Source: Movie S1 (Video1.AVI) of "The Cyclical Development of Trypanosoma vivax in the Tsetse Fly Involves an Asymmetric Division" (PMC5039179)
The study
The authors feed male Glossina morsitans morsitans tsetse flies on mice infected with T. vivax (strain IL 1392), dissect the flies over the following days, and examine the parasites in the gut and mouthparts to follow their development.

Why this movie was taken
It is part of the basic description of infected mouthparts. A proboscis was dissected into a drop of saline and viewed by transmitted light under a microscope. The view is the median region of the proboscis, including the labrum with its chitinous lining; the paper does not say which line or edge in the frame is which. Single panel, no fluorescent marker; colours are only those of the light image. Day after infection, frame interval and scale are not given.

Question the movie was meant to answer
Where are the trypanosomes in the proboscis, how are they arranged, and how do they behave there?

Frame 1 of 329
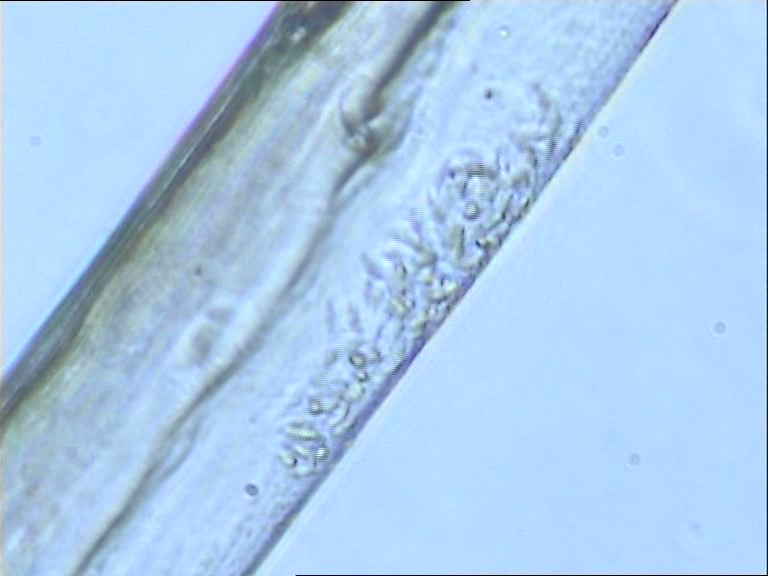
The tsetse proboscis is the fly's feeding tube: blood is drawn up the food canal, formed by the labrum and labium locked together, while saliva leaves through the finer hypopharynx (PMC5606065). *Trypanosoma vivax* is known from other work to complete its fly development in the mouthparts. Ingested bloodstream forms become epimastigotes, which attach to the canal wall, multiply there and then invade the hypopharynx as infective metacyclics (PMC5606065); the flagellum is the known anchor. Attachment probably matters because each blood meal would otherwise sweep the parasites away. The movie asks where they settle, how they are arranged and whether they stay active.

Here the trypanosomes already form an established colony. Dozens of slender or rounded refractile bodies crowd in a band along one side of the median proboscis, about a third of its width deep, while the rest of the interior holds few or none. Many elongated cells lie at an angle to the wall with tapered ends pointing inward, as expected if one end is tethered, and the rounded profiles are probably cells seen end-on or curled. This band plausibly follows the labrum lining, though the lining itself cannot be identified with certainty. Fine comb-like lines around some cells suggest movement during video capture, but one frame cannot establish beating, attachment or division, nor separate epimastigotes from other stages.

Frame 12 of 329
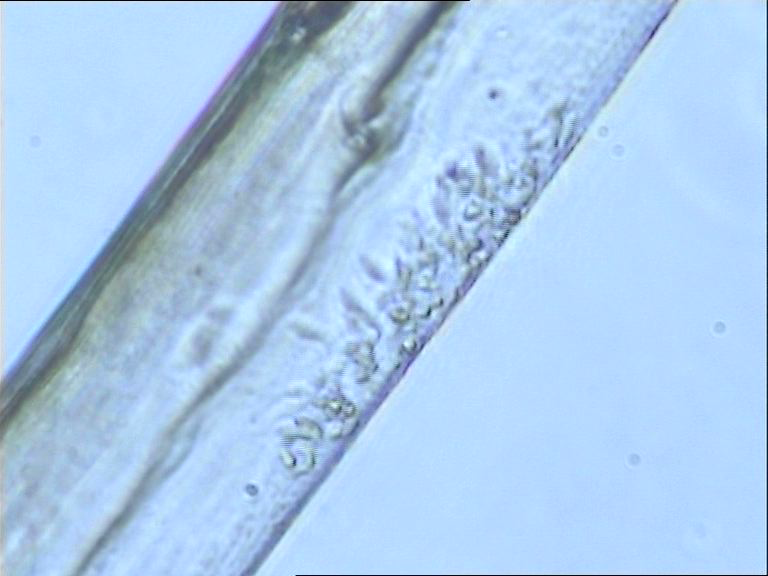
The trypanosomes are alive and moving, yet the colony stays where it is. Their bodies swing and re-tilt while the surrounding fly tissue holds still, so the parasites themselves are probably generating the motion. Along the inner margin, one slender cell starts nearly upright, leans toward the middle of the proboscis over the first half of the interval, then changes little. Neighbours rock less and stay close to their original places. In the crowded upper cluster, rounded outlines give way to spindle-shaped ones, consistent with cells turning in and out of view rather than changing form.

Pivoting without travel is what a flagellum beating on a tethered cell would produce, and no cell can be followed leaving the band. This strengthens the case for attachment at the wall-facing end, although crowding alone could also limit movement. The attachment points and flagella are not resolved, and no division is visible.

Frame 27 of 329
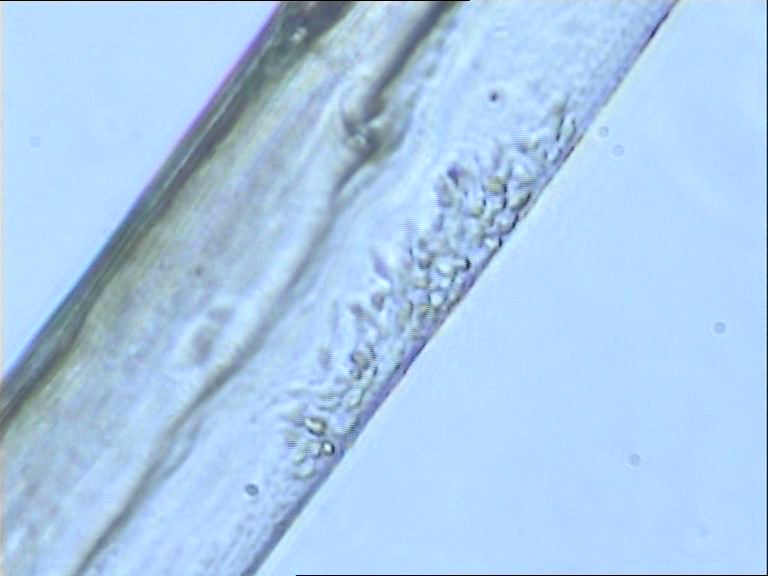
The trypanosomes swing back and forth around positions they keep, as cells anchored at one end would. The slender inner-margin cell that had leaned toward the middle of the proboscis swings back toward upright in two steps, about 35° in the first half of the interval and about 30° more in its last few frames, with a slower stretch between. Its base hardly moves, and it ends as a short, faint profile, probably by tilting out of focus. In the lowest cluster, rounded bodies become a fan of elongated ones and then mostly compact profiles again, so these shapes largely reflect viewing angle rather than a change of stage.

The colony's limits barely shift. The fly tissue stays put, so the preparation itself is not being moved, and neighbouring cells change tilt to different degrees, which makes a single bulk current an unlikely cause. Each parasite's own flagellar beat, plus jostling in the crowd, probably drives the motion. If the flagellum is both motor and anchor, as known for attached epimastigotes, its beat would rock the cell rather than carry it away. The anchor itself remains unresolved, and no cell clearly detaches or divides.

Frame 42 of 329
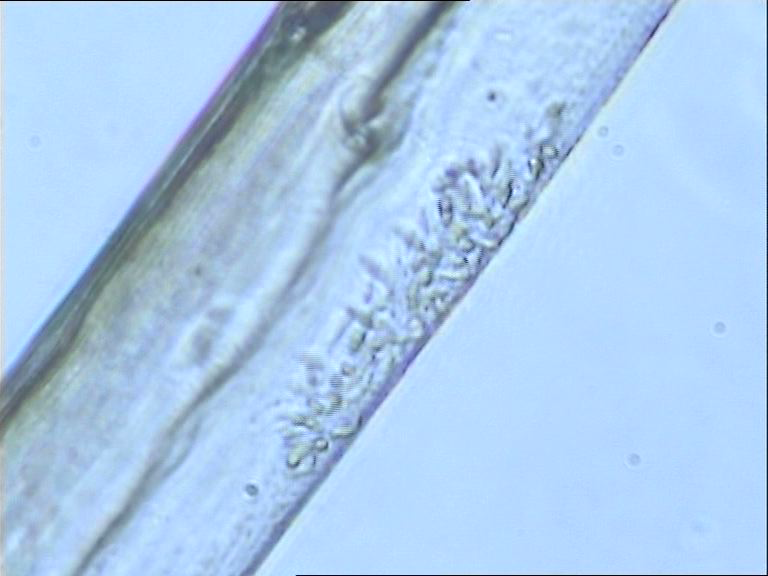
The trypanosomes keep rocking in place, and more of them now lie lengthwise in view, with their free ends forming a fringe toward the middle of the proboscis. The slender inner-margin cell tips over early until it lies nearly along the proboscis beside its neighbours, and rests there as a faint strip about the same base. In the central and upper colony, compact outlines give way gradually to elongated ones. One cell in the sparser stretch below shows a ring-like profile early, then returns to a more solid, oval one with little displacement, as expected if it briefly turned end-on or curled. A tapered inner-margin cell stays in nearly the same spot throughout while others re-tilt around it.

Midway through, a thin line appears that runs from near the inner margin almost to the wall. It could be one cell with a thin, wall-directed end, which would fit flagellar anchorage, but overlapping neighbours could look the same. The differing movements of nearby cells favour individual flagellar beating over flow. The colony's extent is essentially unchanged, and no clear detachment or division is seen.

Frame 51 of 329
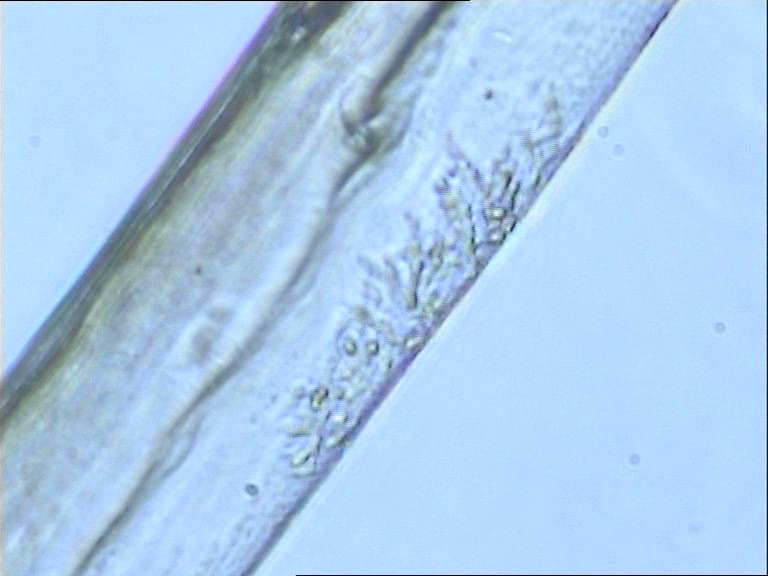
Neighbouring trypanosomes now turn different ways at once, so the colony behaves as many separately driven cells on a common base. Toward its lower part, one compact cell and a fainter neighbour become a pair of ring-like profiles by about mid-interval, then hold nearly still. Two outlines were already present beforehand, so the pair is better read as adjacent cells turned end-on, or curled, than as new daughters. Farther up, bodies lengthen into a looser, spiky fringe, and compact profiles near the wall at the top give way to slender, fainter ones.

In the middle of the colony, slender bodies gradually form a fork, converging toward the wall with their free ends spread. Cells anchored close together would splay this way, as in the rosettes known for attached epimastigotes. Overlap or a dividing cell could look similar, and no separation is seen. The colony's overall limits barely change, still favouring tethering, though the anchors remain unresolved.

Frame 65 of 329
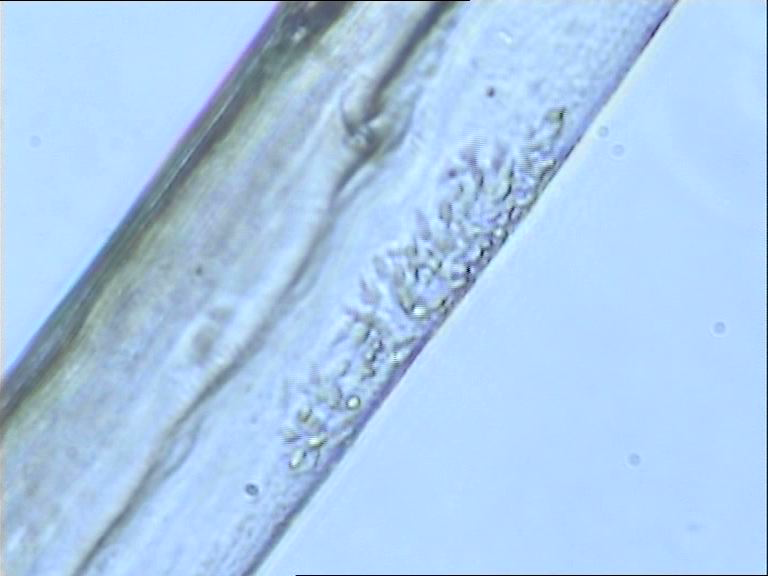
The trypanosomes keep bending and re-tilting from bases that stay near the wall, which again fits cells beating while anchored. In mid-colony, the fork seen earlier gives way early in the interval to a J-shaped profile, with its foot along the wall and its other end pointing inward. The J then persists while its neighbours shift. No cells separate there, so the fork was more likely overlapping cells than a dividing one. The J may be a single flexible body curving above its anchor, though overlap could also produce it.

The pair of ring-like cells breaks up by about the first third, as one becomes part of a short, changing chain of compact profiles. Later, rounded profiles line up along the wall in the upper colony, and the topmost slender cell shortens into a compact one. These are probably cells swinging end-on, some perhaps attached where the wall curves toward or away from the viewer. The colony's extent is unchanged, and no clear departure is seen.

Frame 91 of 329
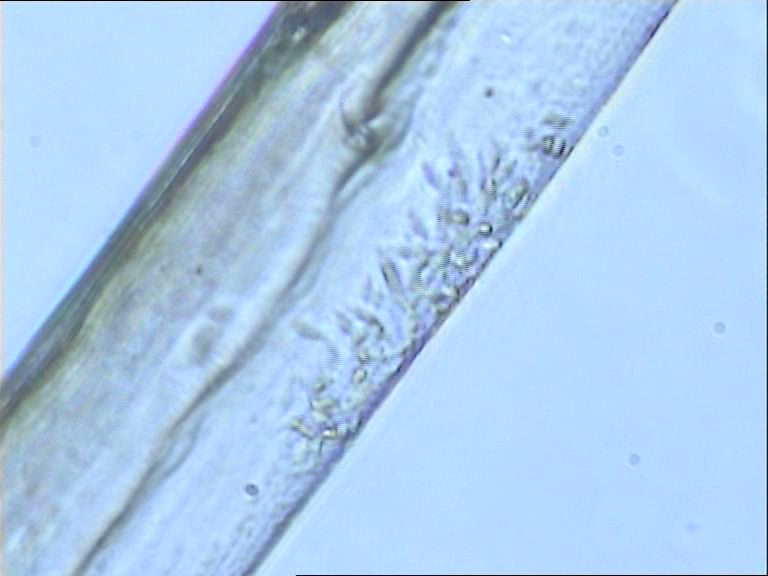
The trypanosomes swing their free ends farther into the proboscis while the crowded base stays along the wall, as expected of tethered, flexible cells. The J-shaped profile opens early into a V of two rod-like bodies meeting near the wall, then breaks up by about two-thirds through. Two neighbours converging near their attachment sites explain it better than one curved cell.

From about mid-interval, a faint slender cell rises from the inner margin of the lower colony and swings through about 80°, from nearly along the proboscis to straight across it. It turns about the same base as the slender cell that had swung out and back at the start and then lain down beside its neighbours, so it is probably that cell, still tethered and on its second outward sweep. The upper colony ends with a fringe of inward-pointing cells, while the topmost bodies become ring-like near the wall, probably by turning end-on. At the lower end, a compact cell is lost from view late, through tilting, defocus or departure. No division is evident.

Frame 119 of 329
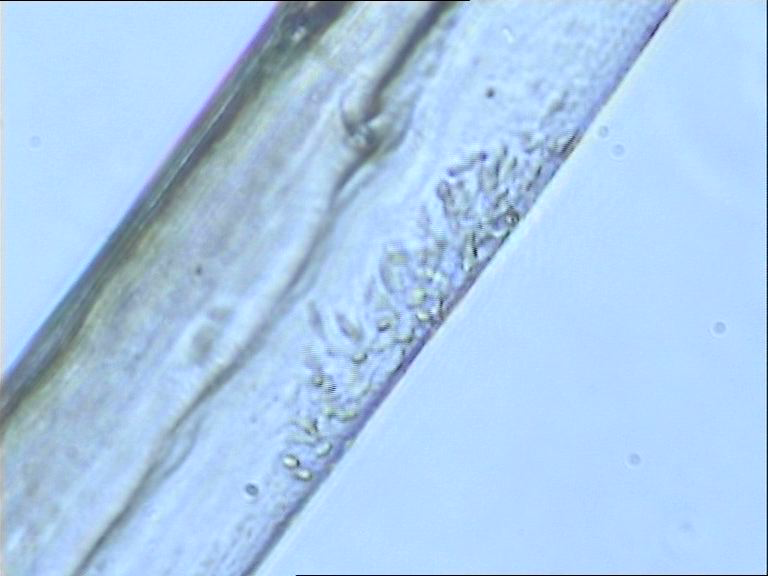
The slender trypanosome that had swung beyond its neighbours now overshoots and comes back, as expected of a cell on a flexible anchor. By about a third of the interval it has passed straight across the proboscis and leans roughly 35° farther, toward the lower colony; it then returns gradually to nearly upright, its base staying in much the same place.

At the lower end, compact bodies reappear by about a third through and settle as a bright pair that holds nearly still. The cell lost there earlier had probably tilted or defocused rather than departed, though its identity cannot be proved.

Farther up, one inner-margin cell shows a ring-like profile, probably end-on, until mid-interval. Its later disappearance leaves a sparser notch as the spiky upper fringe folds into a denser tangle. Independent beating probably keeps rearranging the free ends above a lasting base; no division or clear departure is visible.

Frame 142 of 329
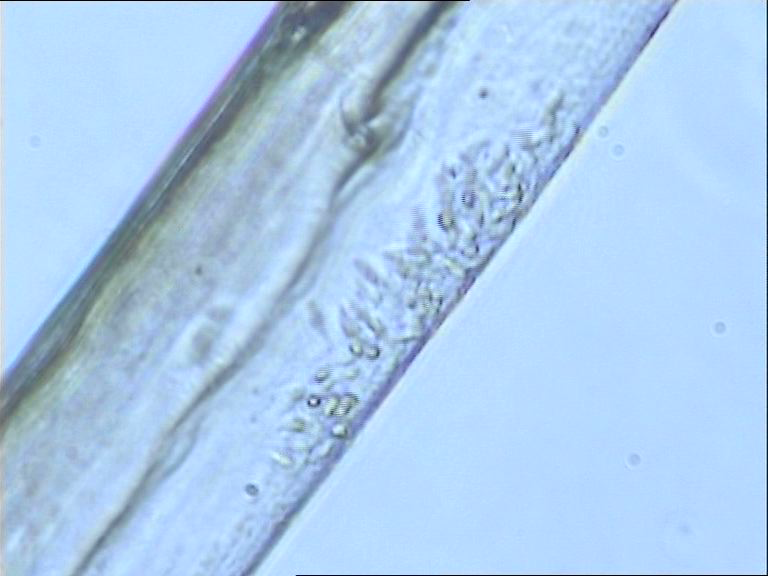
The trypanosomes keep sweeping out and back from lasting bases, the clearest sign yet of elastic tethering. The faint, slender cell at the inner margin of the lower colony bends over toward its plumper neighbour within about the first quarter and lies nearly along the proboscis, where the two can hardly be told apart. In the last quarter it lifts away again about the same base and ends where it began. This is very probably one cell folding down and rising rather than leaving and being replaced, though it is briefly hidden beside its neighbour.

At the far upper end, a long, thin cell arches inward past its neighbours around mid-interval, then straightens, consistent with a flexible body driven by its own flagellum. Two ring-like profiles nearby appear early and soon lose their rings, as expected of cells briefly turned end-on.

The bright pair at the lower end holds until past mid-interval, then gives way to faint, elongated profiles. Just above it, several crisp rings appear close together by the end, among cells that had been spindles or blurs. The preparation is steady meanwhile, so these cells probably turned end-on themselves. Mid-colony free ends spread into a more parallel fringe that refills the notch. No departure or division is evident.

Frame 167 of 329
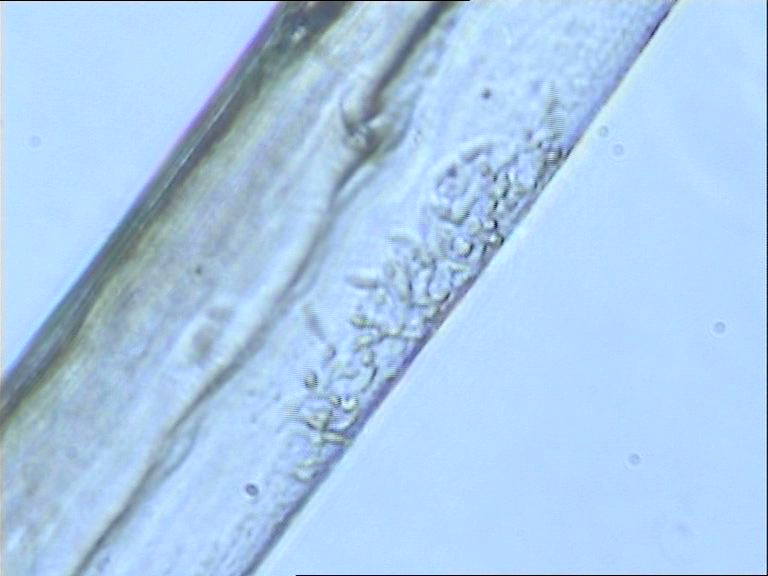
The trypanosomes keep returning to the same places, which strengthens the case for elastic tethering. The slender cell at the inner margin of the lower colony first leans a little farther toward the middle of the proboscis, then folds down nearly along it by about half-way, merging with its neighbours, and rises quickly over the last few frames about the same base. This second fold and return is best read as one anchored cell.

Its neighbour farther up behaves differently: it swings slowly from steeply tilted to pointing almost straight across the proboscis, its base nearly fixed. Such unequal rhythms suggest individually driven cells rather than flow.

Late on, a thin strand in mid-colony runs from a cluster of bodies to the wall, at nearly the same place as a similar line in earlier frames. That recurrence makes a flagellum or narrow cell end serving as an anchor more likely, though overlapping cells could look the same. Above, a protruding slender cell is lost as the fringe folds into looped outlines, while ring-like cells near the wall probably lie end-on. The colony's extent holds, with no clear departure or division.

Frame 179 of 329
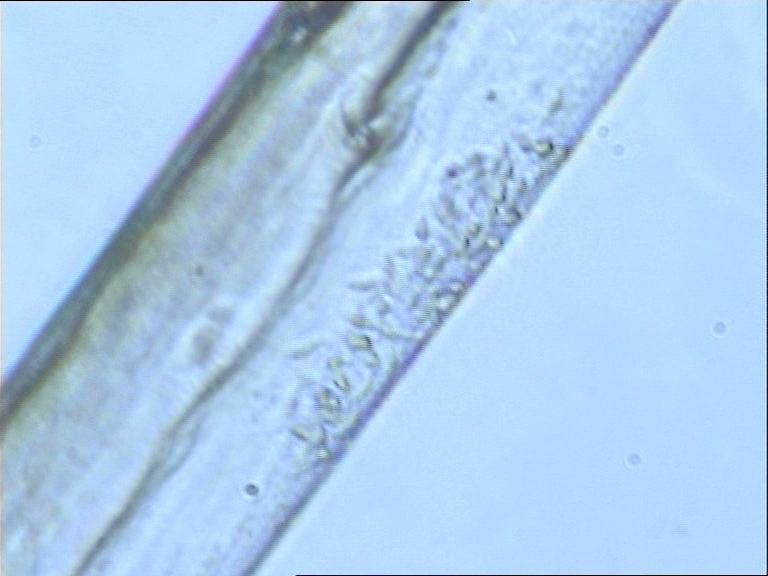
The slender trypanosome at the inner margin of the lower colony now makes its widest swing yet, and it seems to do so on a bent, flexible link. Its body stays fairly straight while turning through about 75°: it is straight across the proboscis within the first few frames and ends some 55° beyond that, leaning toward the lower colony. A thin continuation at its wall-facing end hooks back toward the colony, so the bending is probably in a flagellum or narrow cell end rather than in the body. The base barely moves and lies well inward from the visible wall, so the cell may hang from a long flagellum or be anchored to lining out of focus. Its neighbour farther up holds nearly the same tilt and turns only late, again favouring separately driven cells over flow.

The thin mid-colony strand blurs early but is clear again by mid-interval and persists, straighter, while the bodies around it re-tilt. This makes chance overlap less likely and an anchoring flagellum or narrow cell end more plausible, without proving it. In the last frames the whole preparation starts to jolt, so the blur that spreads over the colony there is not the parasites' doing. No departure or division is evident.

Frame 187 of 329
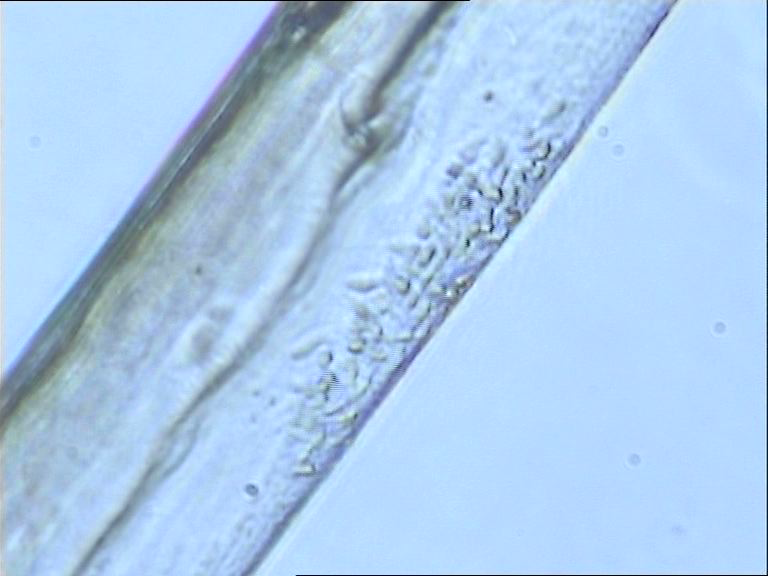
The trypanosomes keep their places through a brief jolt of the whole preparation, as attached cells should. Early in the interval the proboscis and colony shake together and smear, then settle; the fly tissue returns to the same position and sharpness, so cells that sharpen together then are recovering from blur rather than turning or spreading in concert. The colony's limits are unchanged afterward.

Individual cells then keep moving. One ring-like profile in the lower-middle colony collapses into a compact body, while another in the upper colony forms, then shrinks, as cells turning end-on and back would do. Near the wall, separate spindles give way to a zigzag of outlines, probably jostling neighbours.

The two slender cells at the inner margin hold their tilt with little swing. The lower one is cane-shaped: its straight body leans past straight across, and a thin end curves back toward the colony, as a bent flagellar link might. The mid-colony strand stays traceable at the same wall site through the jolt, modestly supporting a real wall-directed flagellum or narrow cell end. No detachment or division is evident.

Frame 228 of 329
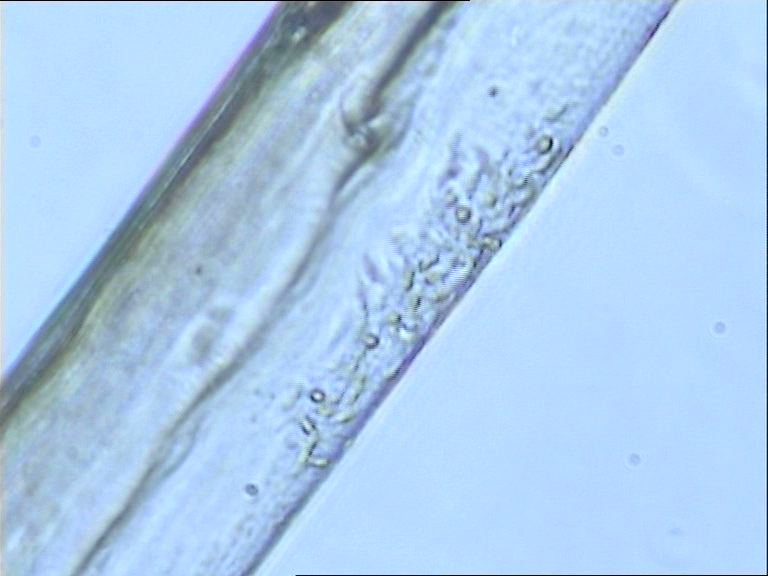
The trypanosomes swing through wide arcs from lasting bases, and neighbours do so at different times, as separately driven cells on flexible tethers would. The upper of the two slender inner-margin cells moves first: from pointing across the proboscis, its free end lifts toward the upper colony by about a third of the interval, holds for a while, then steepens late. Its lower neighbour stays nearly still during that first swing. Around mid-interval it whips through about 120° in a dozen frames, with a thin bent line at its wall-facing end, and then lies as a faint strip along the proboscis. Their shared direction could suggest flow, but the delay argues against a single current.

By the end, crisp ring-like profiles are scattered along the colony among spindle-shaped cells, so the rings probably mark individual cells seen end-on. One in mid-colony lasts until past mid-interval before losing its distinct outline. Near the lower end, a round body appears well inward and another sharpens closer to the wall before the first has faded, so these are two cells, not one swinging between two places.

The mid-colony strand recurs at its wall site until about two-thirds through, then is lost, leaving its anchoring role unproven. The colony's limits hold, with no clear detachment or division.

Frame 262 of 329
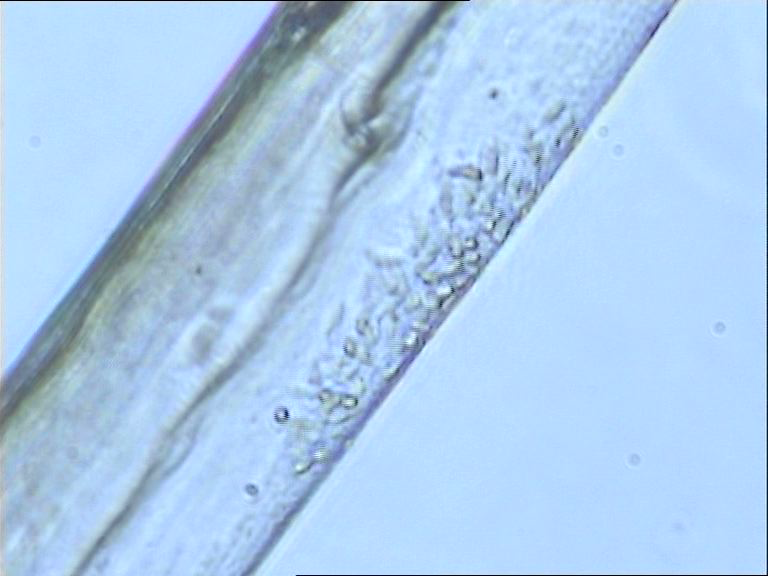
The trypanosomes keep sweeping their free ends about lasting bases, and two slender inner-margin cells now move out of step. The lower one starts aligned nearly along the proboscis and rises through about 60° by about two-thirds of the interval, stopping well short of straight across, then sinks back part of the way by the end. This is a smaller sweep than its earlier ones about the same base, so the cell does not simply repeat one fixed stroke. Its upper neighbour tilts farther across during that return. Opposite late swings are hard to explain by one current and fit separately driven cells on flexible tethers.

Near the lower end, the ring-like body close to the wall disappears early, and another appears well inward by mid-interval, then scarcely moves. No passage between the two places is seen, and rings were present at both at once earlier, so these are probably two cells that happen to turn end-on.

In the upper fringe, a body arches over its neighbours late, probably bending or overlapping another. The colony keeps its limits, with no clear departure or division.

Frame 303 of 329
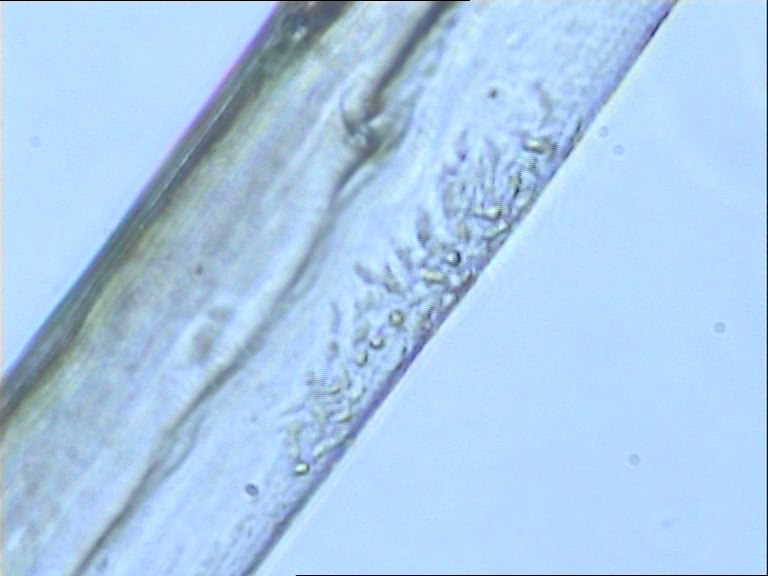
The trypanosomes keep turning between end-on and lengthwise views without leaving the colony, so the rings look like an orientation rather than a cell type. At the lower end, the isolated inward ring holds still until about two-thirds of the interval, then is lost as faint elongated profiles appear near its place. A close pair of rings there also gives way to spindles, while new rings line up in mid-colony. Opposite changes in neighbouring regions, with the fly tissue equally sharp, make a focus shift unlikely; a slight jolt near mid-interval passes without altering the colony.

The slender cell of the lower inner margin finishes sinking by about a third through and rests along the proboscis, then starts to rise again at the end from the same base. Tapered bodies in mid-colony keep pointing inward, suggesting lasting bases. In the upper fringe, a protruding cell swings upright early, the fringe folds into an arch, and free ends splay again late, when a thin cell also reaches inward at the far upper end. Independent flagellar beating on flexible anchors still fits best; no departure or division is evident.

